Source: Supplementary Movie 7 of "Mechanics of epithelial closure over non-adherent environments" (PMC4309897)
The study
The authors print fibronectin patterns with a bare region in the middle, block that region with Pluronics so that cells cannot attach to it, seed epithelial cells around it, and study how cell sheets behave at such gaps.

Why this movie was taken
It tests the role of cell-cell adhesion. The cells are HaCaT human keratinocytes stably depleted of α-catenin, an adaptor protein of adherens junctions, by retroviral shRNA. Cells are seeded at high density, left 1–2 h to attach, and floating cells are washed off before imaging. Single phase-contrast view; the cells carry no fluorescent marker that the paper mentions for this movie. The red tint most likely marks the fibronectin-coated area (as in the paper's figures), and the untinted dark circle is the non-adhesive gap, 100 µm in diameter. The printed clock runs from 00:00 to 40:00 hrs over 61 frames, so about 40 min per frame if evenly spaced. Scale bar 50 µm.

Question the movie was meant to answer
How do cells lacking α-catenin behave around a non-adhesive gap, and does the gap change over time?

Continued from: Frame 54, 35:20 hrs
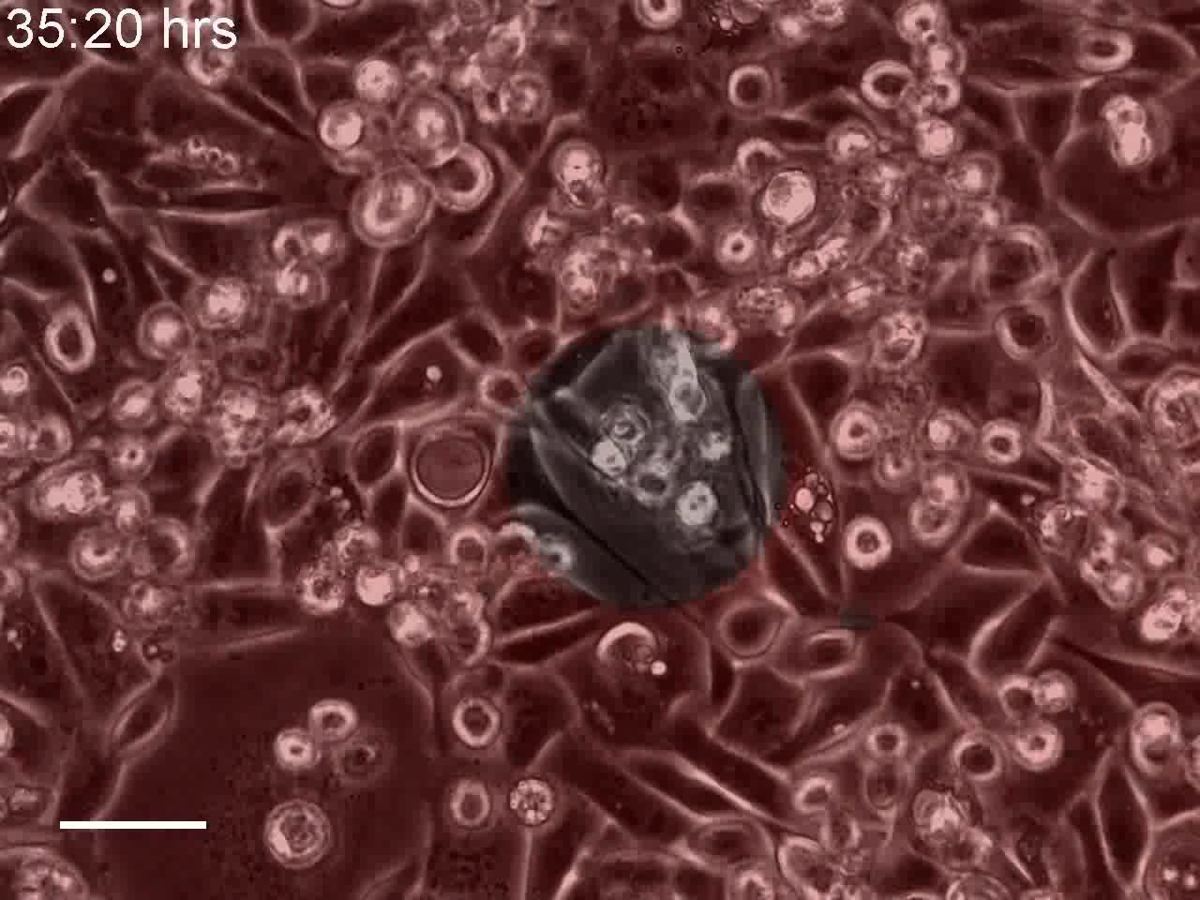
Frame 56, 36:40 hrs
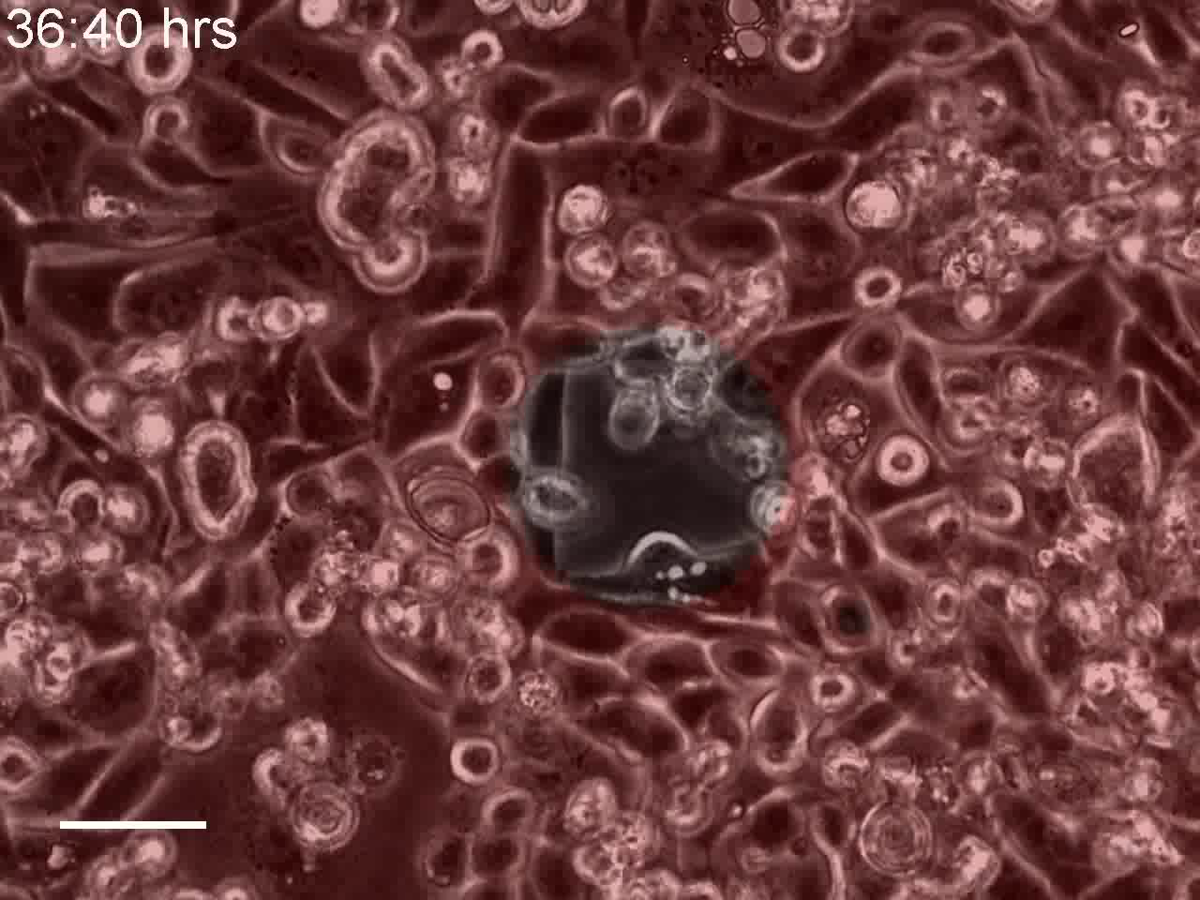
The α-catenin-depleted keratinocytes exchange bridges again, and none of them lasts. At 36:00 a diagonal span runs from the left rim to the lower right with open-looking surface on either side; by 36:40 it is gone, having broken, retracted or swept aside between frames. What remains is an upright band along the left and a nearly horizontal one across the bottom, with straight edges that meet at a sharp corner. Such a corner fits separate taut spans rather than a shared contractile ring. The smooth area they bound, about half the gap if the part under the round cells is included, looks open, although a very thin suspended cell cannot be excluded.

The lower band probably comes from cells on the fibronectin below: a distinctive phase-bright crescent with granules moves about 30 µm from there onto the gap. The round cells leave the centre for the upper and right rim without spreading. Meanwhile, the vesicle-filled rim cell reverses, moving roughly 30 µm up and away, mostly after 36:00, so arrival at the border does not commit a cell to closure.

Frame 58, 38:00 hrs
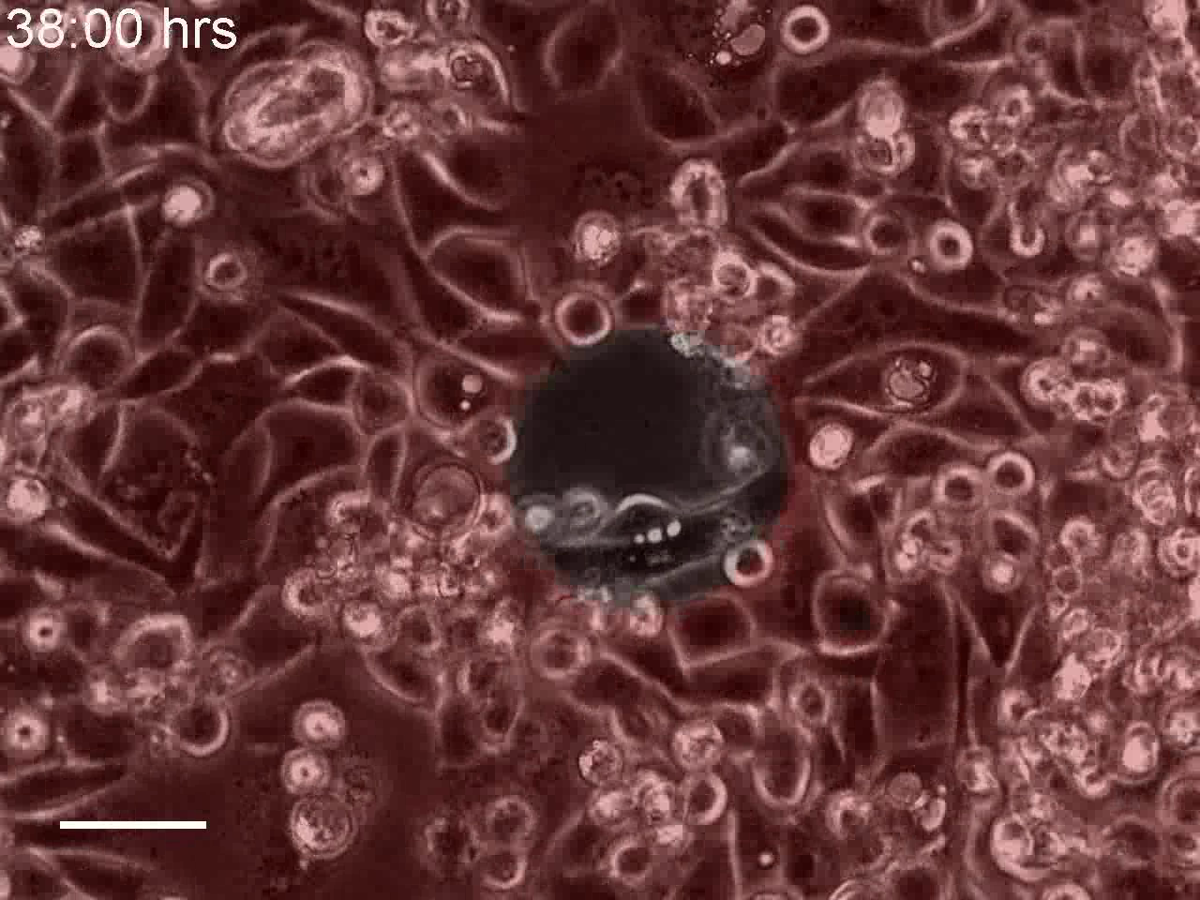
The α-catenin-depleted keratinocytes lose one bridge while another advances, so the gap stays largely open, with about two fifths of it visibly bare and more probably hidden under round cells on the right. The left-hand band narrows toward the rim by 37:20 and is gone by 38:00, probably because its ends crawled off along the fibronectin or it released and retracted. Meanwhile the lower bridge carries its crescent and granules about 15 µm inward by 37:20, then nearly stalls; an unfilled slit opens behind it at the lower rim, so no neighbours follow it in. Its free edge now slants from the lower left to the right rim, as expected if the right-hand anchorage crawled upward along the fibronectin under a taut actomyosin span. No neighbours extend from the upper rim to meet it, and round cells over the gap still do not spread.

In the layer, the vesicle-filled cell moves another 25 µm or so away from the right rim. A large rounded cell to the left disappears by 38:00, and a broad granular flat cell occupies its place, probably the same cell re-spreading. Integrin-based spreading therefore persists late, still without coordinated closure.

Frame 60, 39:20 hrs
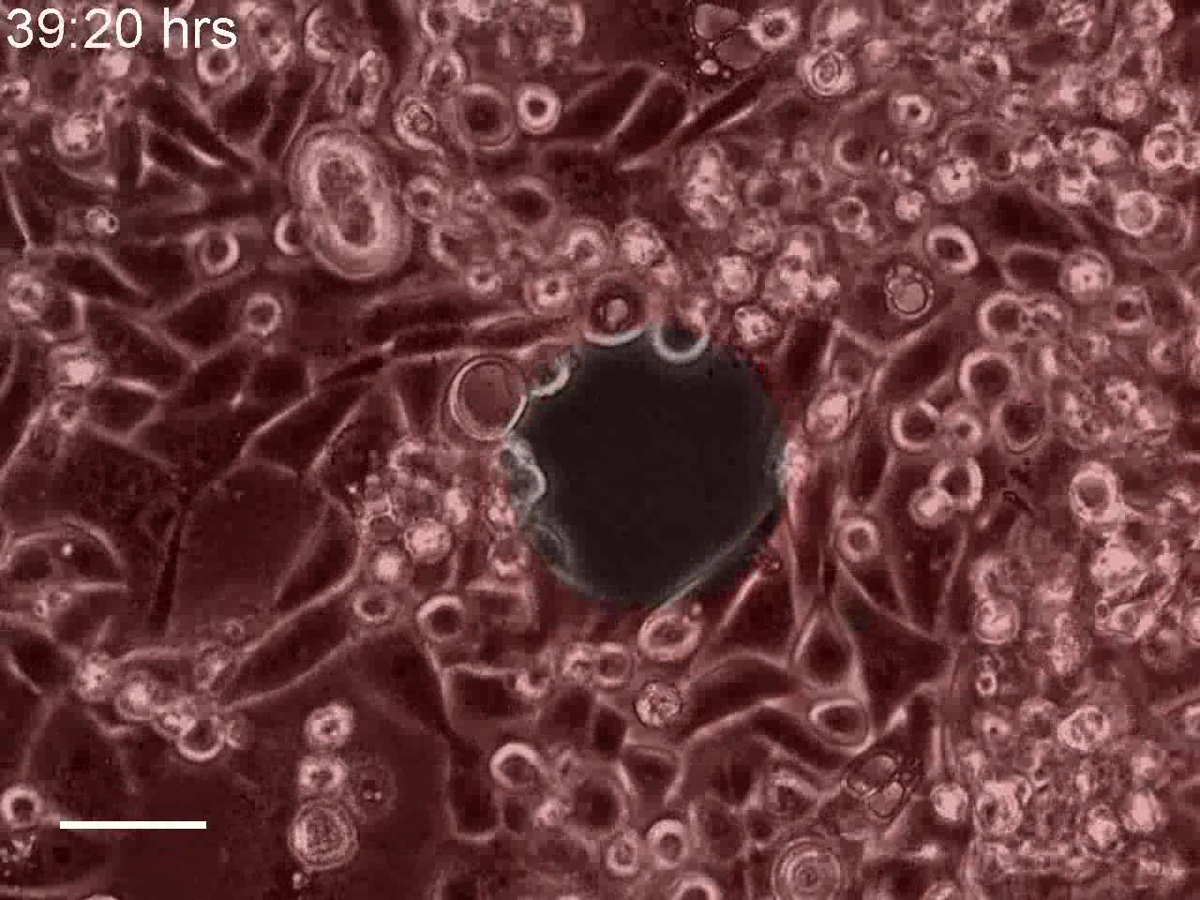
The α-catenin-depleted keratinocytes lose their last large bridge and, after more than 39 hours, leave about three quarters of the gap open. By 38:40 the lower span's left side has receded and its phase-bright crescent has dropped roughly 15 µm back toward the lower rim; by 39:20 only a thin, nearly straight chord remains at the lower right. This stepwise retreat suggests a left-hand anchorage crawled off or released, letting actomyosin pull the span back to the fibronectin, though the moment of release was missed.

The round cells that overlay the bridge are gone from the interior, and those now overlapping the rim do not spread, which supports their having been carried.

Motility is not limiting. A large, pale, thin-rimmed round body, a vacuolated or loosely attached cell, travels nearly 40 µm up along the left rim, probably carried by moving neighbours, and the vesicle-filled cell moves about 30 µm upward beside the gap. Cells thus reach the border and bridge it repeatedly, but, probably for want of α-catenin-dependent coupling, build no lasting suspended sheet.

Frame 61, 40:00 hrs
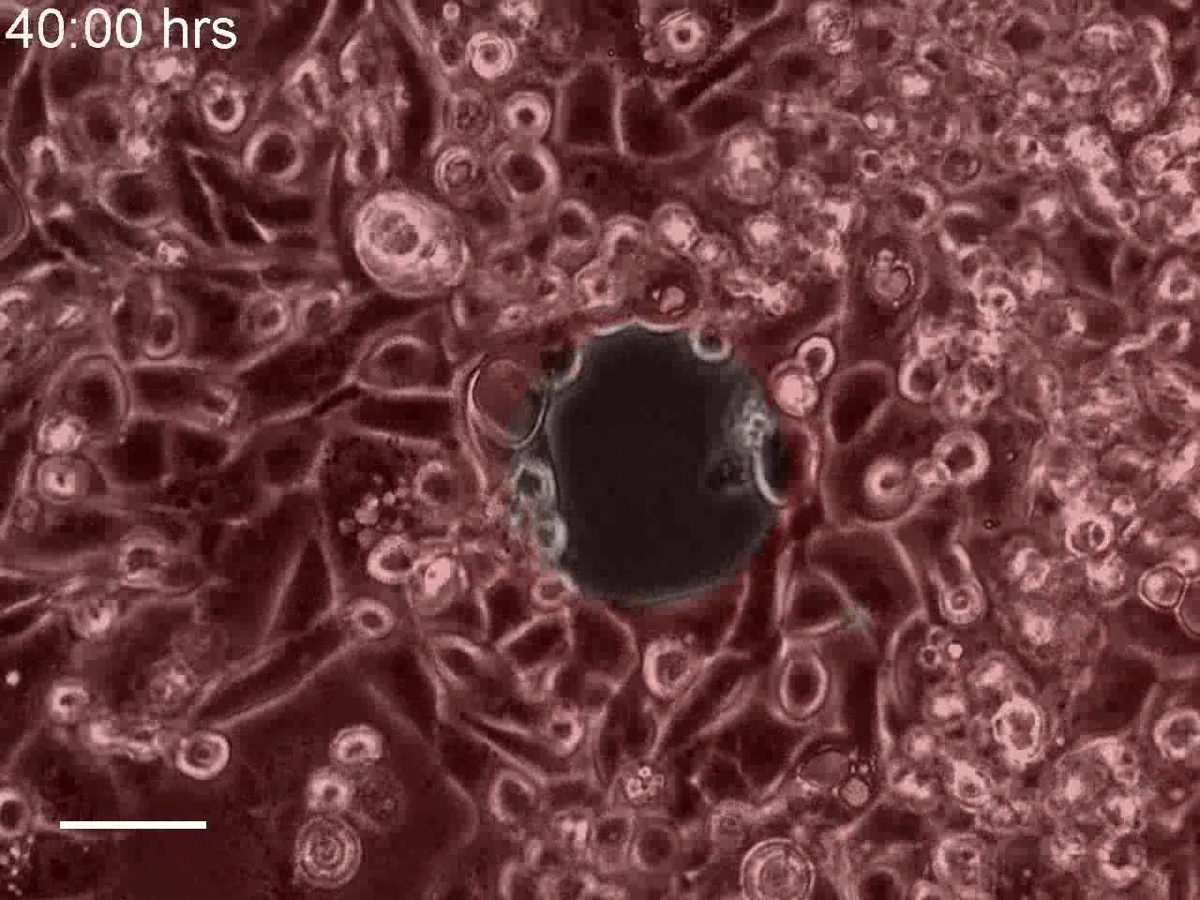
The α-catenin-depleted keratinocytes end the movie with about two thirds of the gap open and a new edge already forming. The last lower-right chord has gone, probably retracted to its fibronectin anchorage or carried off as its ends crawled along the rim. In its place a nearly straight cell edge now spans the left side roughly 10 µm inside the rim, under a row of round cells, and a phase-dark cell margin with a granular body beside it reaches in from the right. The turnover of separate bridges therefore continues to the last frame. The round cells themselves do not visibly spread on the Pluronics.

Outside the gap, cells remain motile. Right of the rim, slender cells give way to broader ones with curved borders, and the large oval cell at the upper left shifts about 25 µm toward the gap, crawling or carried by cells beneath.

Over 40 hours, then, cover rose and fell without producing a lasting sheet, and no frame shows a clearly closed gap. Spreading, crawling and single-cell bridging persist, so the missing step is probably junctional force transfer that would join bridges into a sheet. In the same study's control movie, HaCaT cells with non-targeting shRNA close a 100 µm gap by about 14 h with a connected sheet, which supports a role for α-catenin; cell death or poor retention of rounded cells could still contribute.

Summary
HaCaT keratinocytes grip fibronectin through integrins and pull with actomyosin. α-Catenin normally couples that tension between neighbours at adherens junctions. Here, the depleted cells flattened and crawled within about 4 h, leaving the Pluronic-blocked gap essentially full size. From 04:40, stretched cells crossed it as separate, taut bridges, presumably anchored on fibronectin at both ends. Some parted in mid-span (central strand, stubs by 11:20; upper bridge, forked tip at 22:40); others swung across the gap, probably as their ends crawled along the rim (18:00–25:20). Cover therefore rose and fell: less than half of the gap was visibly bare at 17:20, just over half at 20:00 and about two thirds at 29:20. Visible bare surface was least around 34:00–35:20, partly because round cells hid much of the gap, yet smooth bays with the tone of bare surface remained between the strands. About three quarters was open at 39:20 and about two thirds at 40:00, when a new edge was forming. Cells outside kept spreading and exchanging neighbours, and from about 26:40 round cells gathered over the layer. Motility and single-cell contractility thus persisted without producing a lasting suspended sheet.

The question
The movie answers the descriptive question clearly: the depleted cells reach the rim and bridge the gap repeatedly, but no frame shows it clearly closed, and its open area changes continually. The main uncertainty is 34:00–35:20, when round cells concealed much of the gap and a very thin cell could mimic bare surface. The causal question is better supported by the study's companion movies: control HaCaT cells with non-targeting shRNA close a 100 µm gap by about 14 h, and desmoplakin-depleted cells by about 12 h, in both cases by a connected sheet around a single shrinking opening that ends sealed. Here, separate strands cross in different directions and nothing seals in 40 h. This fits loss of the α-catenin link between cadherin complexes and actin, which strengthens under force [PMC9402232]. Junctional force and actin are not visible, the control layers start more confluent, and α-catenin-rescued cells are not shown in the movies compared here, so off-target effects, cell death or poor retention cannot be excluded.

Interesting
1. Bridges sweep around the rim instead of staying fixed, and often leave bare surface behind them. Their ends may crawl along fibronectin while the span stays under tension. I am moderately confident, since 40 min intervals allow replacement by other cells. Faster imaging of sparsely labelled cells with paxillin and actin reporters, plus laser cutting of bridges, would test this.

2. Round cells pile up late, most densely at the upper right by 40:00. The accumulation is clear; its cause is not. It could reflect death, mitotic rounding, weak retention or overgrowth; in keratinocytes, α-catenin helps hold YAP in the cytoplasm, and disrupting that complex activates it [PMC11641583]. Control layers hold few round cells at 14 h, but were not followed for as long. Death dyes, EdU, a cell-cycle reporter and YAP staining, compared with rescued cells, would separate these.

3. Giant flat cells persist beside small ones, and one round cell opened into a giant by 03:20. Failed cytokinesis, fusion or differentiation-linked enlargement are possible; I have low confidence in any one. Nuclear and membrane labels with lineage tracking, DNA content and involucrin staining would distinguish them.

